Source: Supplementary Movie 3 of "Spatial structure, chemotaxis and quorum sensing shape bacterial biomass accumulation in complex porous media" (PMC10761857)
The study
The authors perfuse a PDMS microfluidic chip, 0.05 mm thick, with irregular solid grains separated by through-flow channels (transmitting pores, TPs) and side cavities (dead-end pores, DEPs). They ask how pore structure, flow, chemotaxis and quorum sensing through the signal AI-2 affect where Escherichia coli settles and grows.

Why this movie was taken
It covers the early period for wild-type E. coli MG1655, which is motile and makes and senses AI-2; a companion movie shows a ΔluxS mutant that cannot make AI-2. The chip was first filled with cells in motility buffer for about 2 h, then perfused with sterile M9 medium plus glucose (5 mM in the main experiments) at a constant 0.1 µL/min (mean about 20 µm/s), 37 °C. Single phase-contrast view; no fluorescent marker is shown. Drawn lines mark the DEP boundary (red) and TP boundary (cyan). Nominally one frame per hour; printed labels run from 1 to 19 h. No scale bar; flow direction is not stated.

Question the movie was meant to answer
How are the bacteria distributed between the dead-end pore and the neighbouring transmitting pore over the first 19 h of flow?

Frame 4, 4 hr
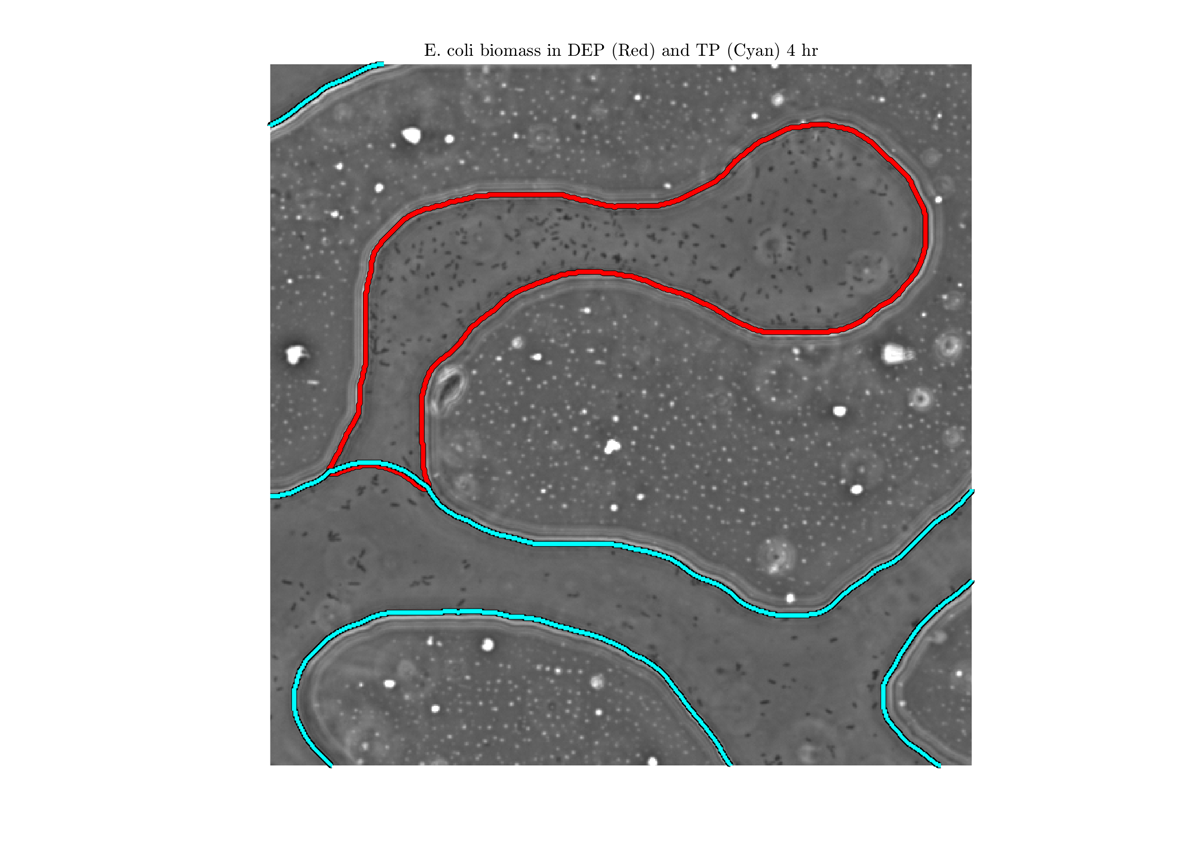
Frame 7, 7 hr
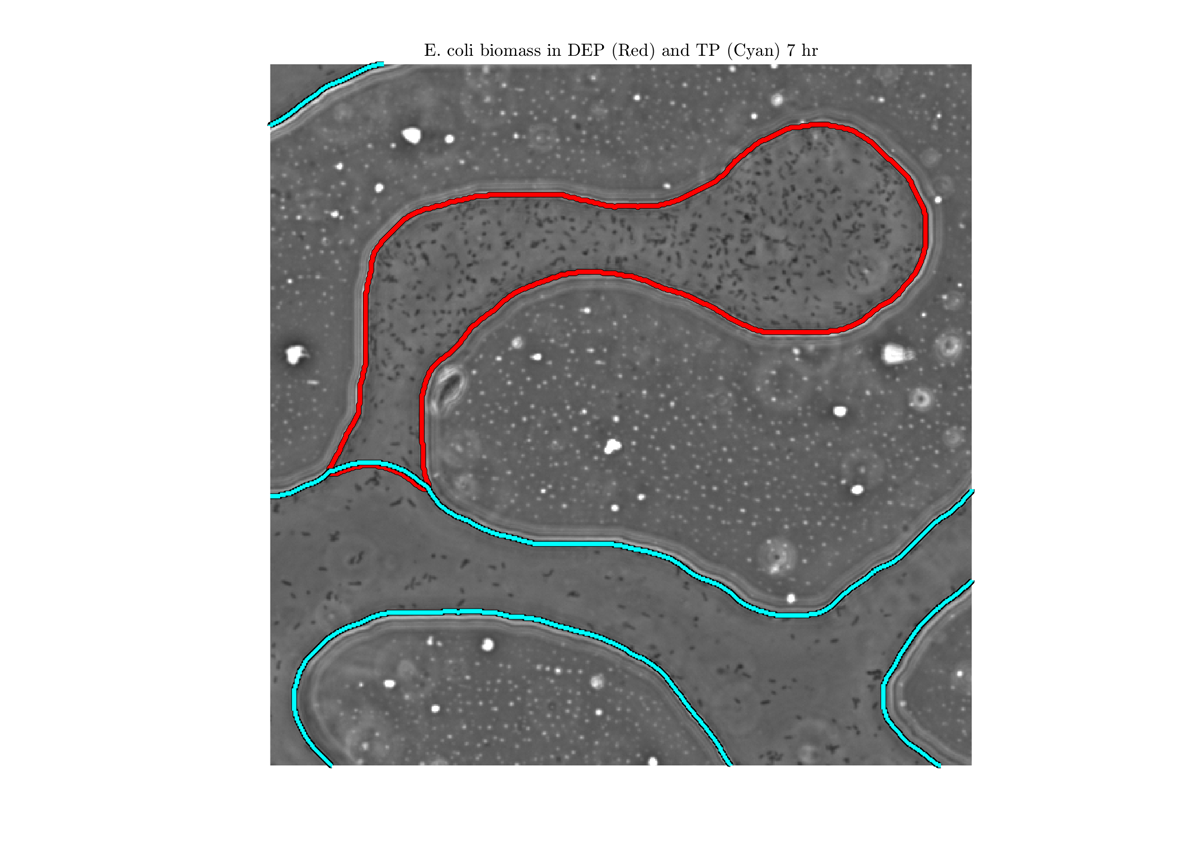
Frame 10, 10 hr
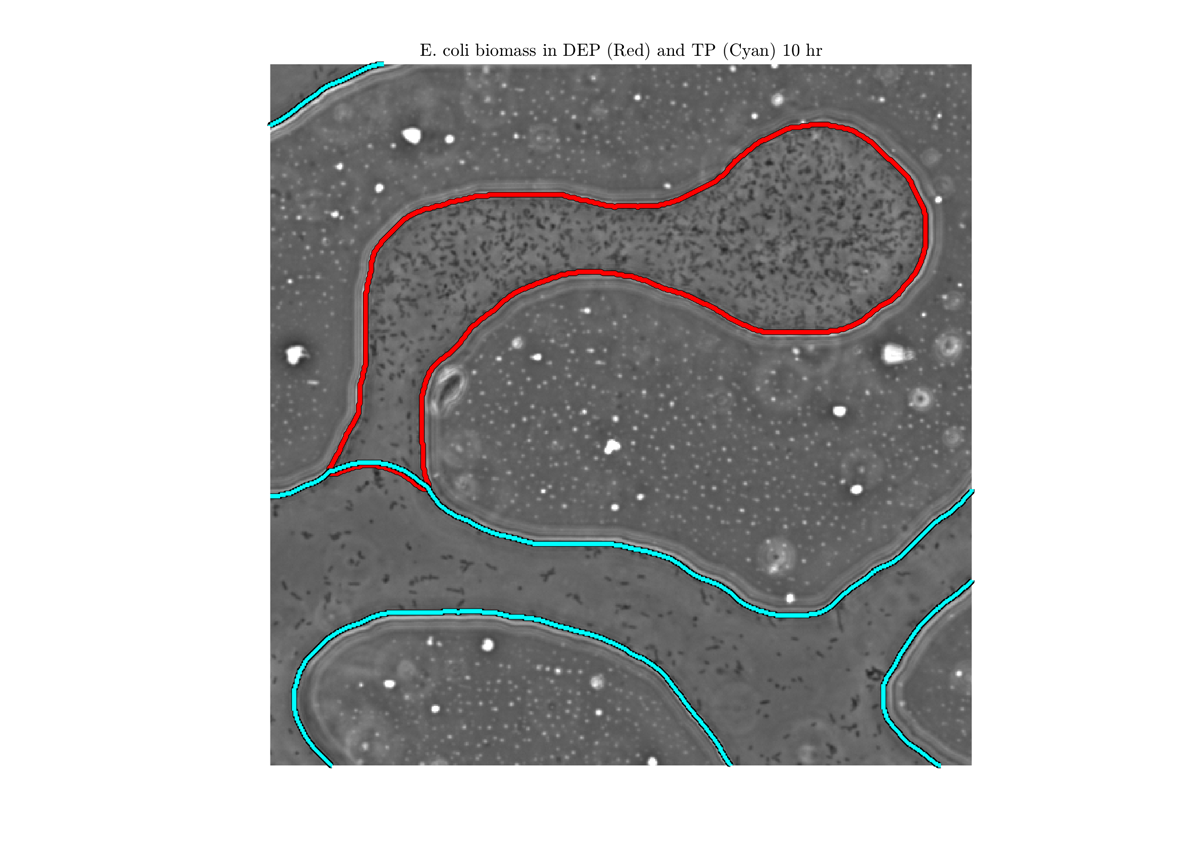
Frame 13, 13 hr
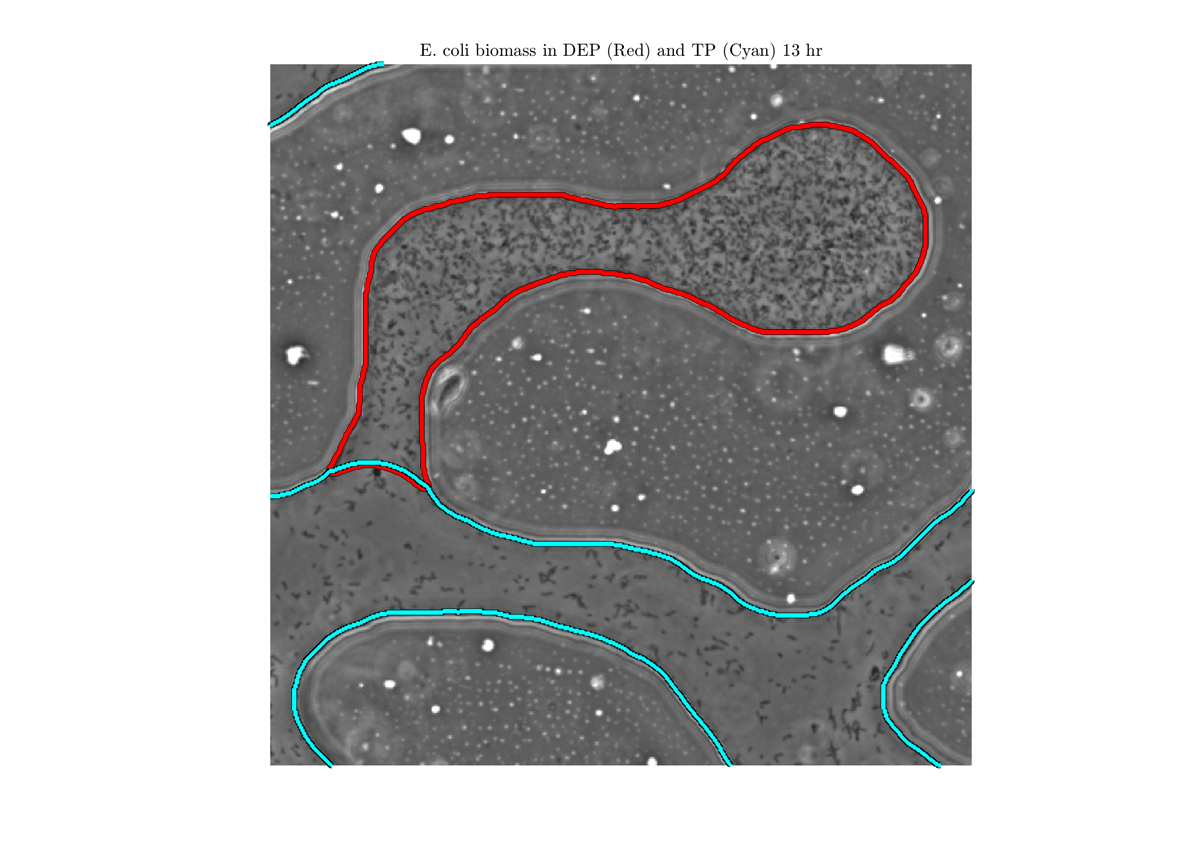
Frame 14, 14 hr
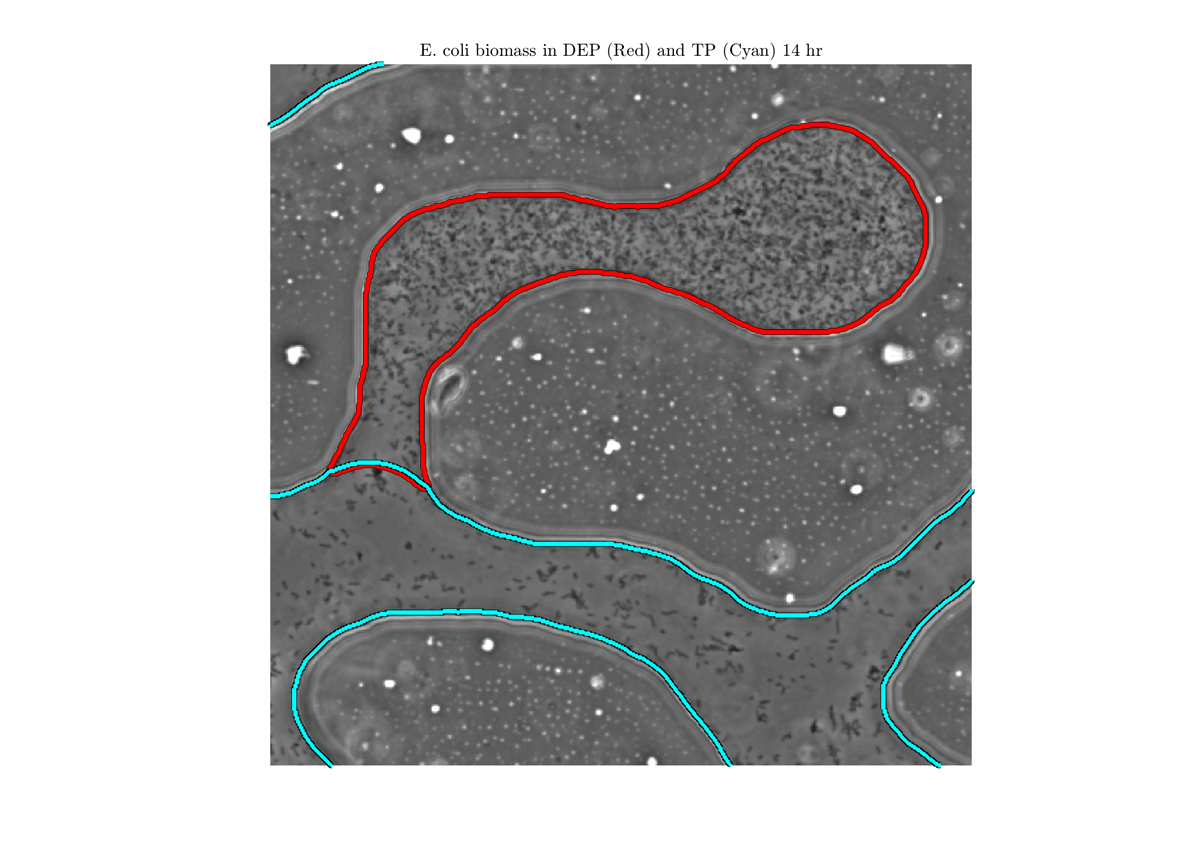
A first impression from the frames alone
The dead end keeps its population although freely diffusing swimmers should leak out faster than they divide. Seen: the population rises and holds an interior-high, mouth-low profile from 4 to 16 h while most cells rearrange between frames. Known: a growing population with a washed open end persists only if division beats diffusive escape, which sets a critical pore length (critical patch size argument). Inference: with typical run-and-tumble diffusivities and roughly hourly division, that length would be around a millimetre, longer than this pore appears when scaled by rod length. Geometry plus growth may therefore be insufficient for vigorous free swimmers. Something probably lowers their effective spreading or biases it inward: AI-2 attraction, surface residence, low motility or re-entry at the mouth. This treats retention as a quantitative puzzle, where the notes offered retention plus growth as a possibly complete explanation.

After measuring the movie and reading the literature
Dead-end retention is real; leak puzzle unproven
Bacteria do build up in this side pocket, but about a third of the wild-type objects in view there are still in place an hour later and the channel outside also holds growing cells, so the claim that free swimmers should all leak away rests on assumptions that the images do not meet and on exit rates nobody measured here.

What is missing comes first. The finding claims that cells should leak out faster than they divide, and neither rate can be measured in hourly frames. No exit event was counted.

The build-up itself is real in this one pore. Cell cover rises about 18-fold from 1 to 16 h, and the pore-to-channel ratio reaches about 3, then falls to 2 as the channel fills; other thresholds agree. The interior-high profile is not held throughout: the mouth is denser at 1-3 h, the inner half from 4-5 h, and the contrast later fades. The last two frames are copies of frames 15 and 16, outside the claimed interval.

The arithmetic works under its own assumptions. On the outlined pore, with an absorbing mouth, hourly division needs a diffusivity below about 5 µm²/s, far under textbook values for swimming E. coli. But two assumptions are contradicted by the images. About a third of wild-type objects in the pore are in place an hour later (917 of 2,300 object-intervals, 0.34 above chance). And the channel carries its own growing cells. A third is doubtful: the paper's filling curve without attractant implies exchange over about three quarters of an hour, an effective diffusivity near 6 µm²/s. That would shrink the shortfall from about forty-fold to two-fold at hourly division. It is my estimate, read from a graph made in another medium, and may be low; slower division or other printed scale bars widen the gap.

Growth with such exchange would give a ratio near 1.8 (inference). The ΔcheA strain reaches 1.9, but Δtsr only 1.3 and ΔluxS 0.85, while wild type reaches 2.7. The match is therefore mixed. I favour slow exchange, growth and directed motion together, at about 0.55. The authors already report the retention and attribute it to AI-2 chemotaxis; the escape budget is what I did not find in the parts I read.

Other movies are also mixed. Four of four large dead ends in Movie 1 exceed the channel, but by about 19-20 h so do four of four in the ΔluxS Movie 2.

One loose end remains. In the single ΔluxS pore, about 1,013 of 1,101 object-intervals at 2-12 h are stationary, falling sharply after 14 h. A reviewer warned that luxS loss might change adhesion. A chip difference could do the same. The stationary share does not explain the wild-type excess, since it is lowest in the wild-type pore. Minute-scale tracking in both strains would decide it.

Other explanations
1. AI-2/Tsr chemotaxis alone (authors). For: WT 2.7 against Δtsr 1.3 and ΔluxS 0.85; inner peak appears after 4 h. Against: ΔcheA climbs to 1.9; ΔluxS dead ends in Movie 2 exceed the channel by about 19-20 h; the ΔluxS objects seen in Movie 4 barely move at 2-12 h. Sole cause 0.3; contributor 0.75.
2. Surface residence alone. For: about a third stationary. Against: the stationary share is lower in the WT DEP than in its TP or in ΔluxS, the reverse of where the excess lies; six-hour residence only 0.10-0.14. Sole cause 0.1.
3. Growth plus slow exchange alone. For: predicted ratio near 1.8. Against: WT exceeds it and Δtsr and ΔluxS fall short. Sole cause 0.15.
4. Re-entry or upstream shedding. For: most TP objects stay while cover only doubles in about 5 h. Untestable at 1 h. Contributor 0.5.
5. Oxygen or nutrient taxis, or lowered motility on glucose. No early test seen. 0.15.
6. Focus, crowding or threshold artefact. Can distort the late plateau, not the 1-8 h rise. Under 0.05.

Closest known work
Nearest, opened: PMC10761857 (source). Same: retention of WT in dead ends, explained by AI-2 chemotaxis with strain controls. Left over: an escape-growth estimate and an hour-to-hour stationary fraction, neither found in the parts read.
Opened in passages: PMC9250523. Same kind of dead-end chip; passive particles escape with power-law times cut off at depth²/D through vortices. Differs: no growth, motility out of scope.
Listing only: PMC5056481, E. coli autoaggregation by AI-2 chemotaxis, no dead end or leak; PMC6547659, mean residence time of swimming bacteria in microstructures, no growth.
Searches on retention, critical patch size and growth versus escape returned no matching test in their listings. Critical patch theory is textbook (recalled, not read here).

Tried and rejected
WT 18 and 19 h frames: exact repeats, dropped. Pore-length test in Movie 1, as a critical length would predict: three tiny stubs, one bright and two dim; four large pores all retain; too few lengths to decide. Pixel-overlap persistence replaced by object matching with shifted null, same ordering. Speed or diffusivity from this movie: impossible at one frame per hour. Absolute length from one scale bar: unreliable. Stationary fraction as the reason for the WT excess: direction is wrong (lower in WT DEP than in TP or ΔluxS).

